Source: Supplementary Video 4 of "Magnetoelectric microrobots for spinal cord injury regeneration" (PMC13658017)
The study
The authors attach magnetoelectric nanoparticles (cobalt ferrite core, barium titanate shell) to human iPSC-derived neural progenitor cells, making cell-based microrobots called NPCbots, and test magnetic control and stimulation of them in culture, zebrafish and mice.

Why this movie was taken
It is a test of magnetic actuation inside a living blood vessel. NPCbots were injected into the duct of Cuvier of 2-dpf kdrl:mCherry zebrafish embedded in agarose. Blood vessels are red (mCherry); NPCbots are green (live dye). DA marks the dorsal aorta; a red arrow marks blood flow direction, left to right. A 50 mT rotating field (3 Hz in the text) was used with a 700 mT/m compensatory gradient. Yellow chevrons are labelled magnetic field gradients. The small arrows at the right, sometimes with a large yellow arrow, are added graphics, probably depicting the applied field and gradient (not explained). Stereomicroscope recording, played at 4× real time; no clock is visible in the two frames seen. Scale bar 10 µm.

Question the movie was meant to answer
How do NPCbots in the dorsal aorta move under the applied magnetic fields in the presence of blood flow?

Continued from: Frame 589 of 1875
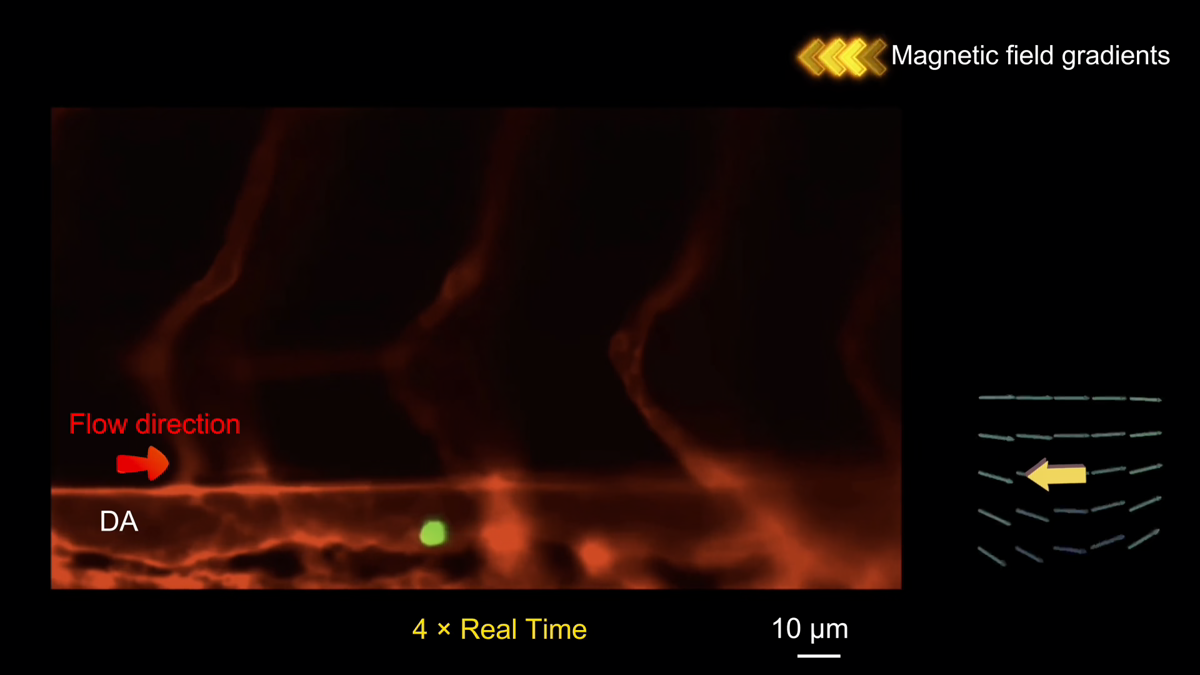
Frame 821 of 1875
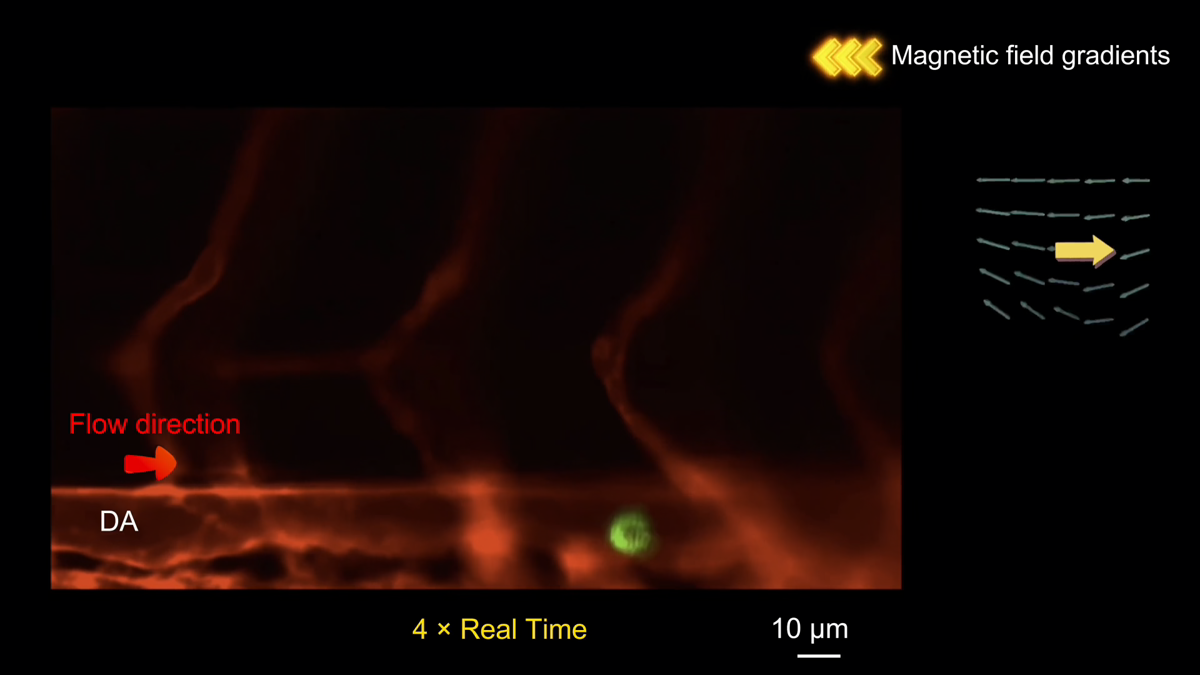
The NPCbot finishes its upstream run and then reverses, so the second change of direction again accompanies a flip of the large arrow while the gradient chevrons stay upstream. The cell first gains about 18 µm against the blood. After the flip it travels some 67 µm tailward relative to the endothelium, passing an intersegmental root without entering. This strengthens reversed rotation as the switch, although tailward motion alone could be passive drift.

The tailward pace, roughly 3 µm/s on the same playback assumption, nearly matches the long upstream run. Strong flow should have made the two very unequal, so blood drag at this cell is probably either weak or largely cancelled by the gradient. Near-exact cancellation of normal pulsatile flow seems less likely than weak local flow.

The cell broadens to about 10 µm and looks dimmer and mottled as it re-enters the downstream stretch, where the aortic roof is also blurred while the upstream roof stays sharp. This is better explained by an aorta tilted through the focal plane than by swelling, rotation or anything special at the branch.

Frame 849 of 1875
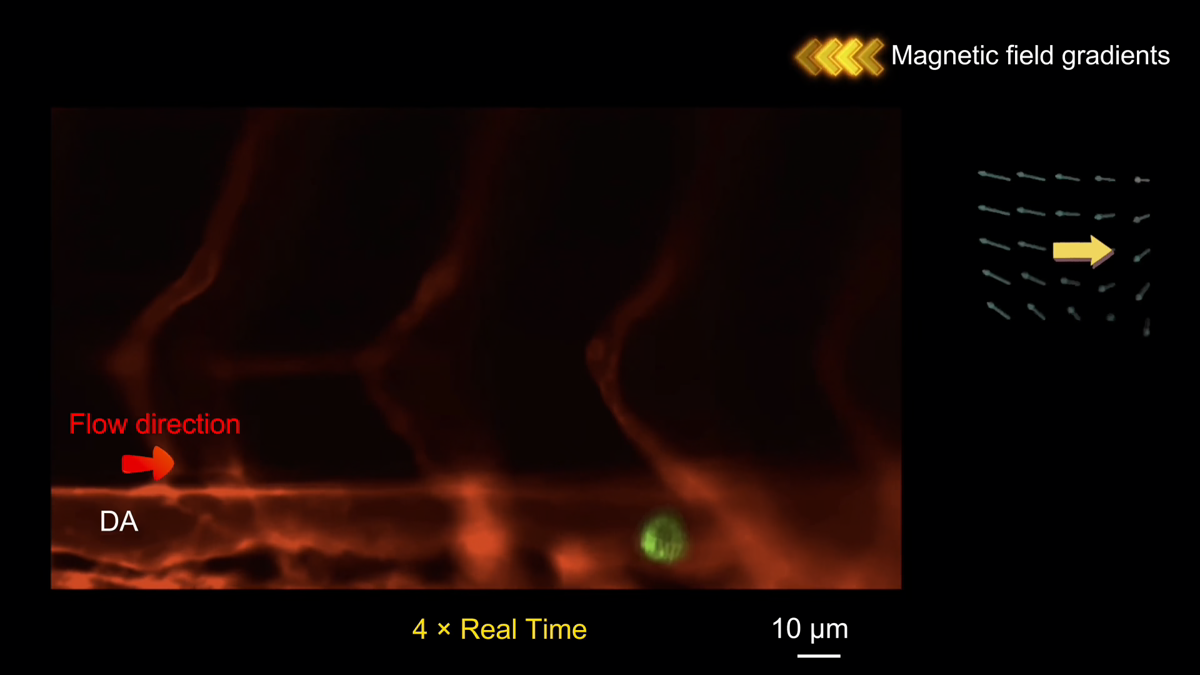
The NPCbot continues tailward with the blood. It gains about 9 µm relative to the endothelium and sinks slightly toward the aortic floor as it nears the oblique branch. On the same playback assumption this is 2-2.5 µm/s, somewhat slower than the last run, but two short displacements are too few to show true slowing.

The dark, poorly stained zone changes from an off-centre notch to diffuse mottling, then to a hollow above a brighter lower rim. The cell also keeps widening slightly and dimming as it moves deeper into the blurred stretch of aorta, and out-of-focus NPCbots in saline show the same kind of hollows. Loss of focus therefore explains the pattern; turning is possible but is not shown by it.

Images seem to refresh only about every 2 s, when a 3 Hz field would complete some six turns, so neither spin rate nor direction can be read.

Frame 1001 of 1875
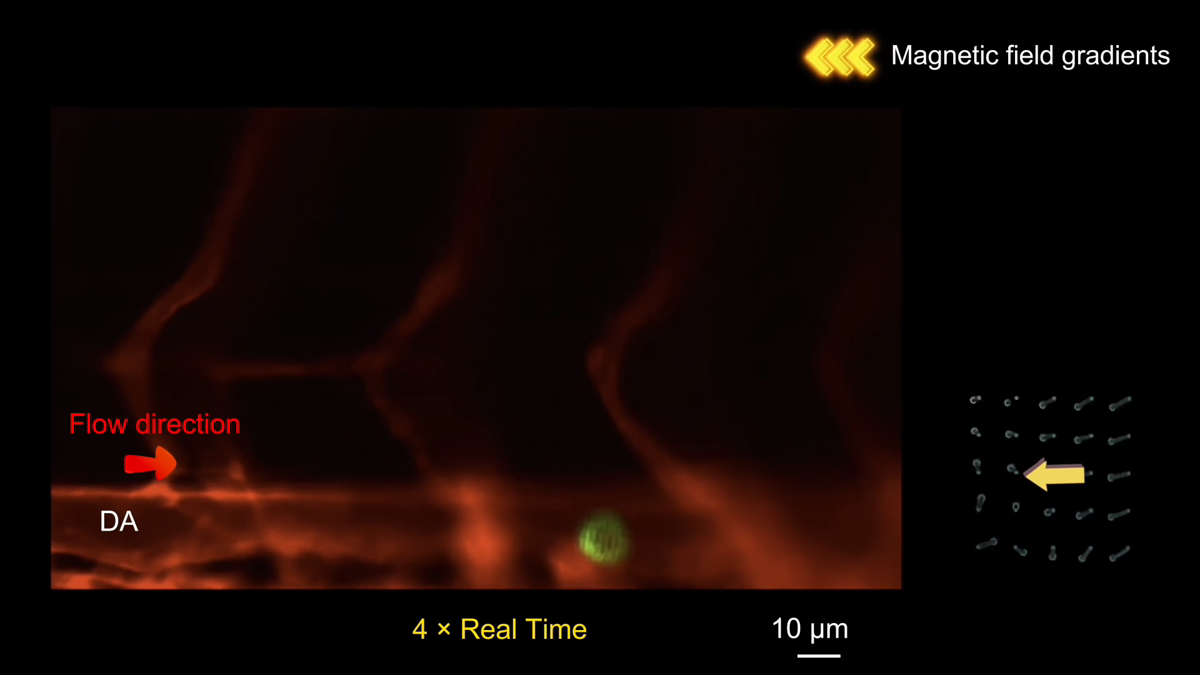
The NPCbot reverses a third time, again switching from tailward to upstream travel as the large arrow flips while the gradient chevrons stay upstream. Before the flip it barely advances, about 3 µm by the scale bar, and rises slightly beside the oblique endothelium at the branch. This supports the slowing I was unsure of. It also lingered here before, so wall contact or branch flow may impede it.

After the flip, the cell moves upstream in every sampled interval, gaining about 17 µm. That is roughly 1.2-1.5 µm/s on the same playback assumption, about half the long upstream run's pace. An unchanged gradient and passive flow do not readily explain such repeatable switching. Reversed rotation, coupled to movement by endothelial traction, fits better, but the drawn vectors do not reveal the turning sense.

The cell looks 11-12 µm wide and finely banded, while the aortic walls around it are at their most blurred. Its size and dye pattern therefore report poor focus and give no evidence about turning.

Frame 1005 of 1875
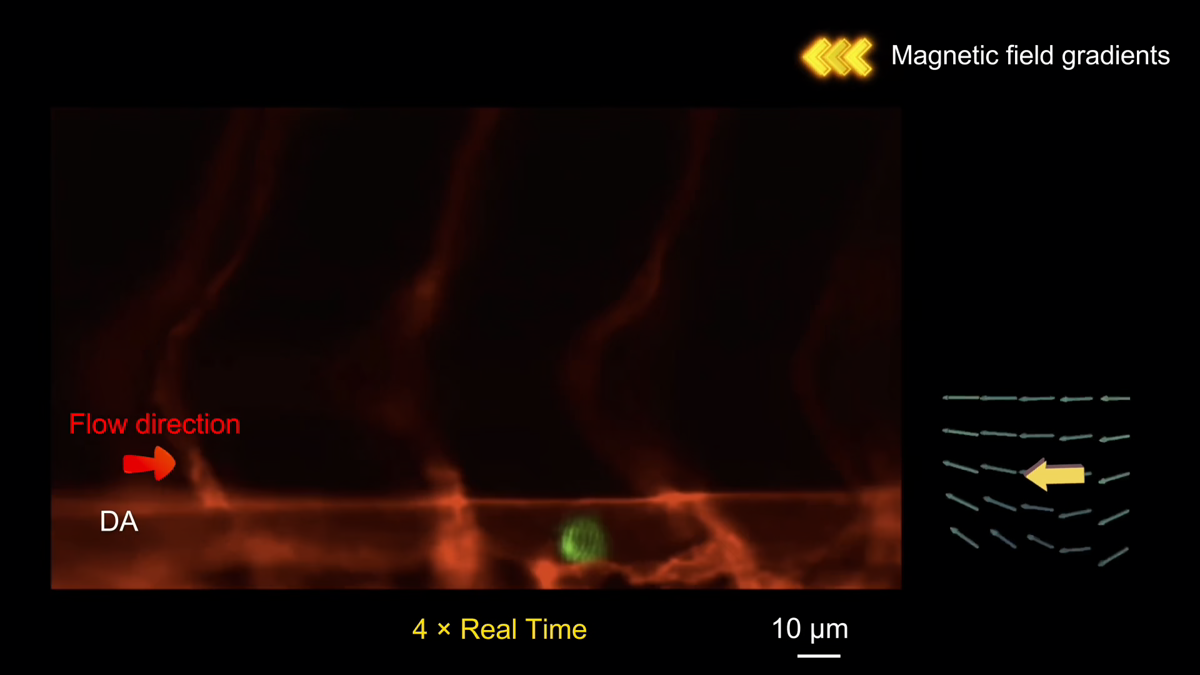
The NPCbot's dye moves 4-5 µm upstream in this one image, about the same step as in the previous images, so its own upstream travel probably continues. The aorta and its branches shift a similar distance in the same direction, and also about 2 µm ventrally. The fish or stage has therefore moved, and the walls sharpen far faster than endothelium could remodel.

The cell does not share these changes: it follows little of the ventral shift, and its dye stays broad and banded beside a roof and floor that are now crisp. The dye and vessel images were probably not taken at the same moment, so the cell's apparent contact with the floor and its share of the lumen should not be read as real. Neither near-wall flow nor endothelial traction is supported here.

The sharp downstream roof and newly blurred upstream walls show that the focal plane has moved to the other end of a tilted aorta.

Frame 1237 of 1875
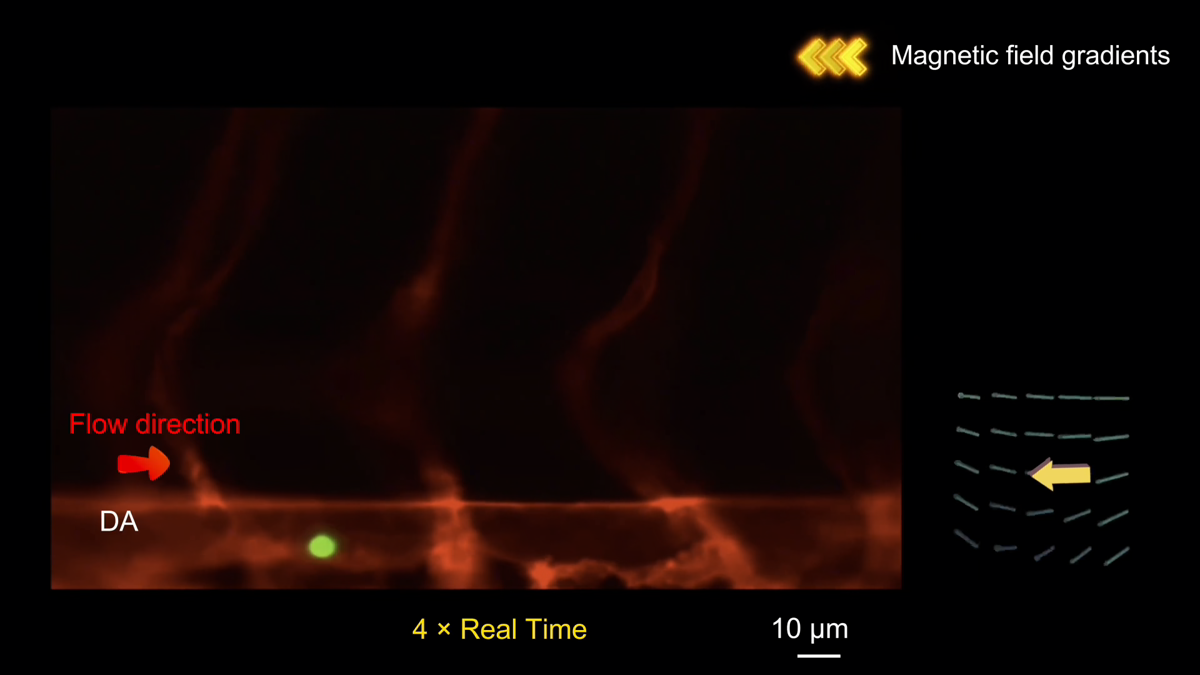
The NPCbot continues upstream against the marked blood flow, while the rotating field and upstream gradient settings appear unchanged. It covers about 56 µm relative to the endothelium, passing an intersegmental root without entering. On the same playback assumption its mean pace is 1.5-2 µm/s, but it falls from roughly 2.5 µm/s around the branch to below 1 µm/s at the end, short of the next root. The nearly constant settings suggest a local cause: faster blood, poorer traction or contact with endothelium, though none is visible directly.

The cell rises about 4 µm as it crosses the branch and sinks again beyond it, as it did on the earlier upstream run, so the wall's shape or branch flow probably guides it there.

In the first image of this interval the dye turns into a bright, compact disc and makes an extra jump of the size of the tissue shift seen one image before. The dye image thus appears to trail the vessel image by one refresh, about 2 s, so positions relative to the wall are reliable only while the tissue is still.

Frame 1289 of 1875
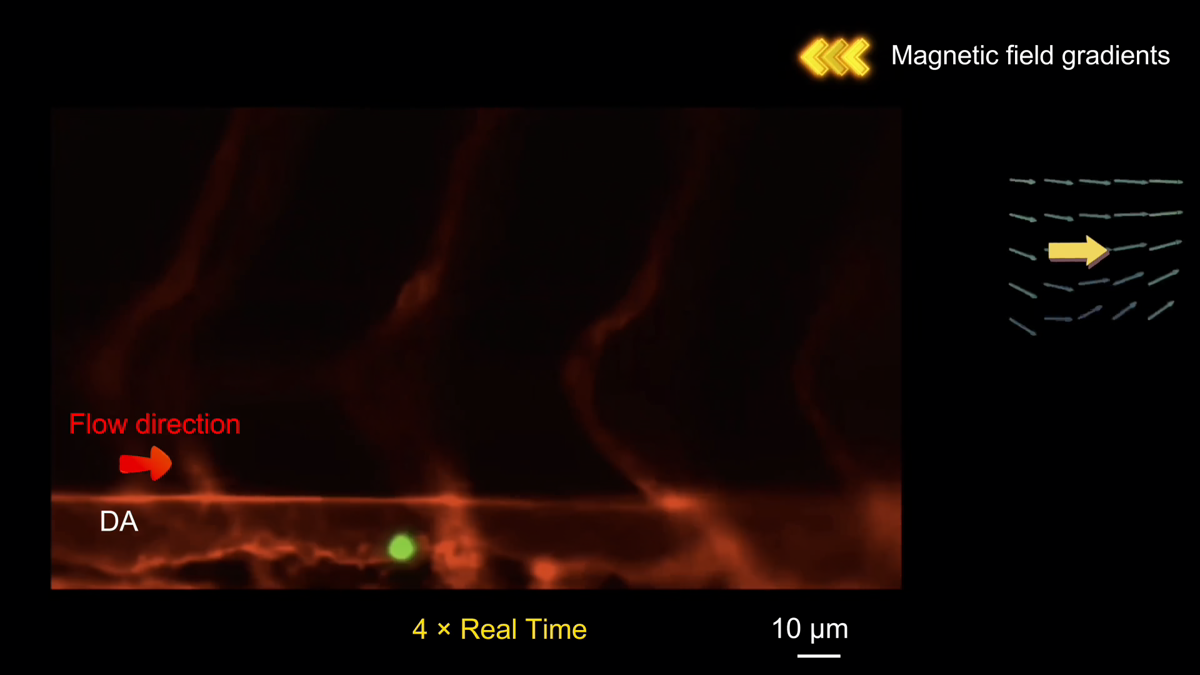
The NPCbot stalls against the marked flow, then makes its fourth reversal and heads tailward, again with the large arrow flipping under unchanged upstream chevrons. It first makes no progress, so magnetic drive and blood drag, perhaps with wall resistance, are nearly balanced. The tailward turn then seems to begin one image before the arrow flips, with about 5 µm gained while the cell is out of focus. The drawn arrow may therefore be only roughly timed, or the cell briefly drifted with the blood. In all it gains about 18 µm toward the next intersegmental root, at roughly 2.5-3 µm/s once moving, much like earlier tailward runs. Reversed rolling with blood assistance fits, though release into slow flow could look the same.

Mid-run, the dye spreads into a faint disc about 20 µm wide while the aortic roof is sharp, then returns to a compact disc. The vessel itself was almost completely blurred one image earlier. With the dye trailing by one refresh, this is a shared refocusing and not the cell moving in depth.

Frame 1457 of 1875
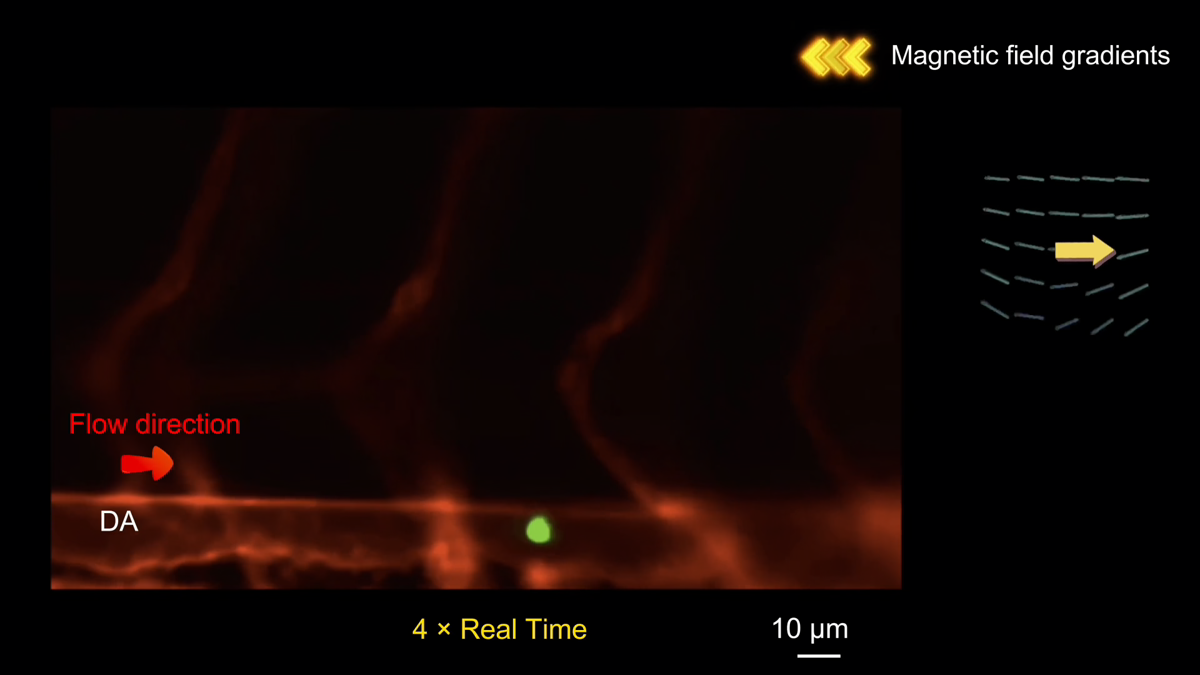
The NPCbot continues tailward with the marked flow and crosses the intersegmental root without entering. It gains about 31 µm relative to the endothelium, but at only 1.2-1.5 µm/s on the same playback assumption, about half its pace just after the turn. It slows most, to about 0.6 µm/s, while overlapping the branch endothelium, then recovers to 1.5-2 µm/s and slackens again. Drawn settings are unchanged, so local contact or branch flow probably impedes it.

The cell lifts about 3 µm off the floor as it reaches the branch and then stays near mid-lumen, so floor rolling cannot explain this run. Mid-stream blood would normally be fastest, so it is probably on a side wall or in very weak flow. Since this run is slower than some upstream ones, my suggestion of blood assistance now looks doubtful.

The compact, sharply imaged cell changes from oval to slightly cornered, which is compatible with turning but too slight to prove it.

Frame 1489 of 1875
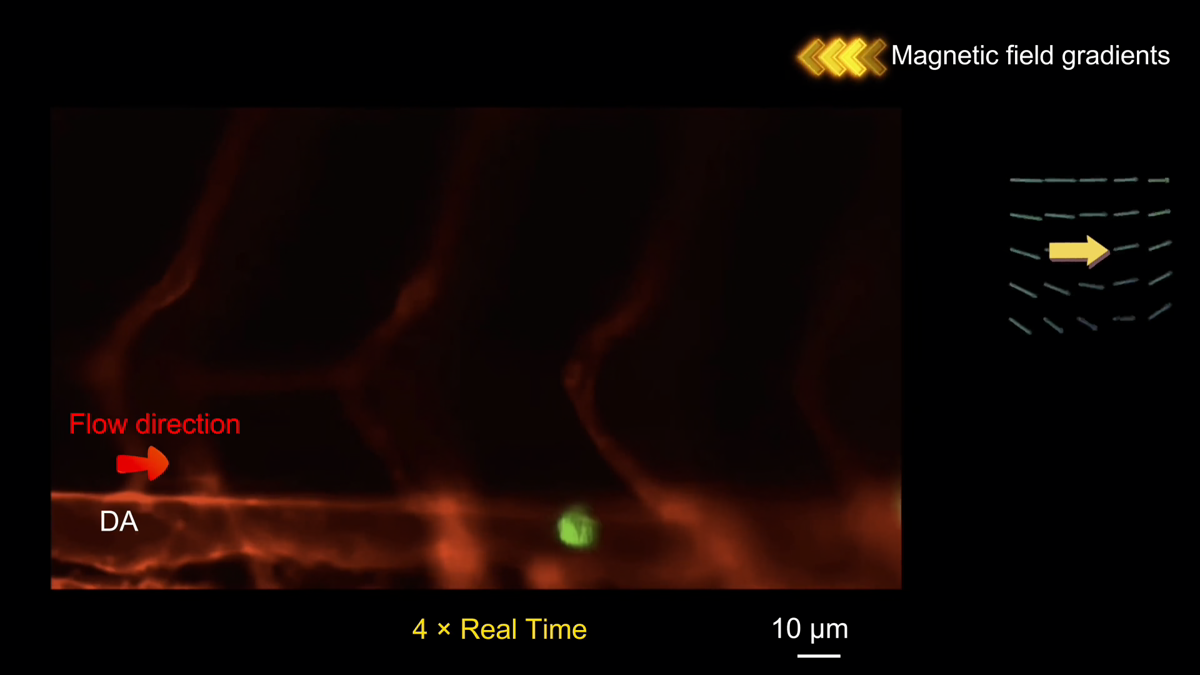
The NPCbot keeps moving tailward along mid-lumen, gaining about 8 µm relative to the endothelium in two sampled steps. On the same playback assumption its pace is 1.5-2 µm/s, about that of the previous run's recovery. The slackening at the end of that run therefore did not become a stall, and the drawn settings are unchanged. The cell keeps its height between roof and floor, again arguing against floor rolling; side-wall traction and weak flow both still fit.

As the cell approaches the oblique branch, it appears to broaden to 9-10 µm and its dye becomes streaked, all in the second step and too fast for swelling. The aortic endothelium had blurred about one image earlier, the same delay between vessel and dye images seen at earlier refocusings, and the downstream walls here are the most blurred. The cell has therefore probably just passed out of the shared focus. Similar patterns on earlier runs fall in the same blurred stretch, so they need no special effect of the branch on the cell, and they do not show rotation.

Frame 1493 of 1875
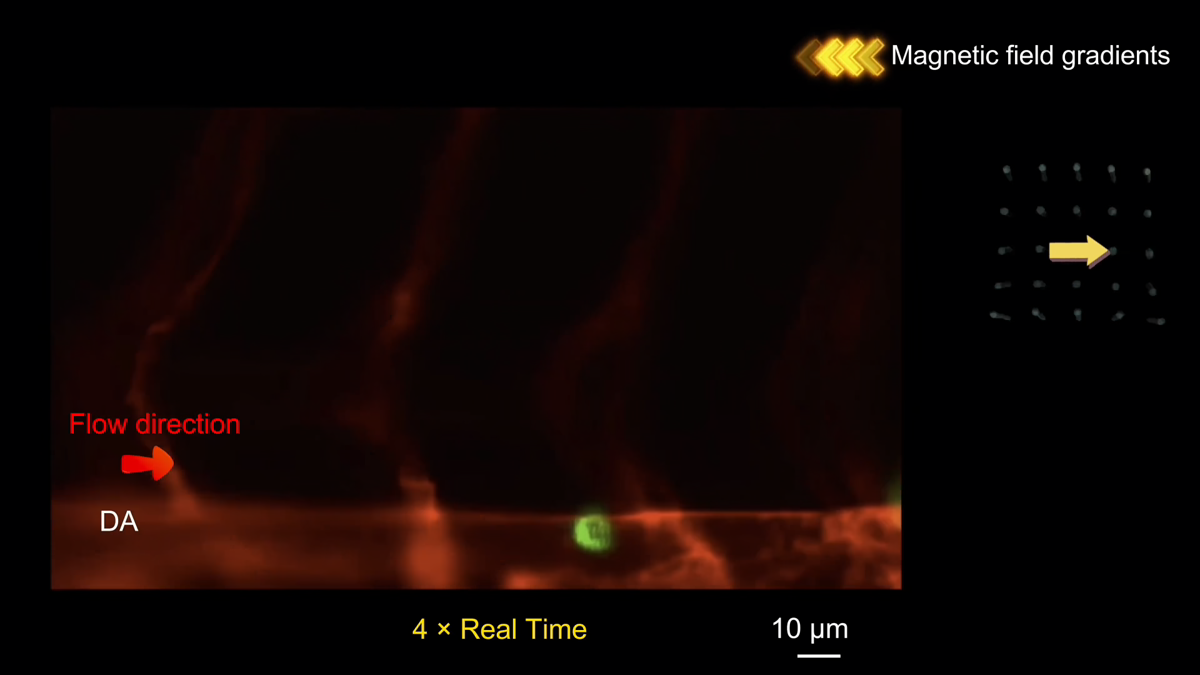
The NPCbot keeps travelling tailward toward the oblique branch, gaining about 4 µm in this single image update. The neighbouring intersegmental root and a patch of floor endothelium shift about 5 µm upstream, and the intersegmental vessels change shape and sharpness far faster than endothelium could remodel. The fish, stage or focus moved. Since the dye image has trailed the vessel image at each earlier refocusing, the cell's 4 µm is probably its own progress, and adding the tissue shift to it would overstate the pace.

For the same reason the cell's apparent contact with the newly sharp aortic roof is not reliable. Its still broad, notched dye beside crisp endothelium is what a delayed dye image would give, and does not show turning or movement in depth.

Faint live dye also shows at the tailward limit of the recorded aorta, beside the roof, so another labelled cell is probably close by.

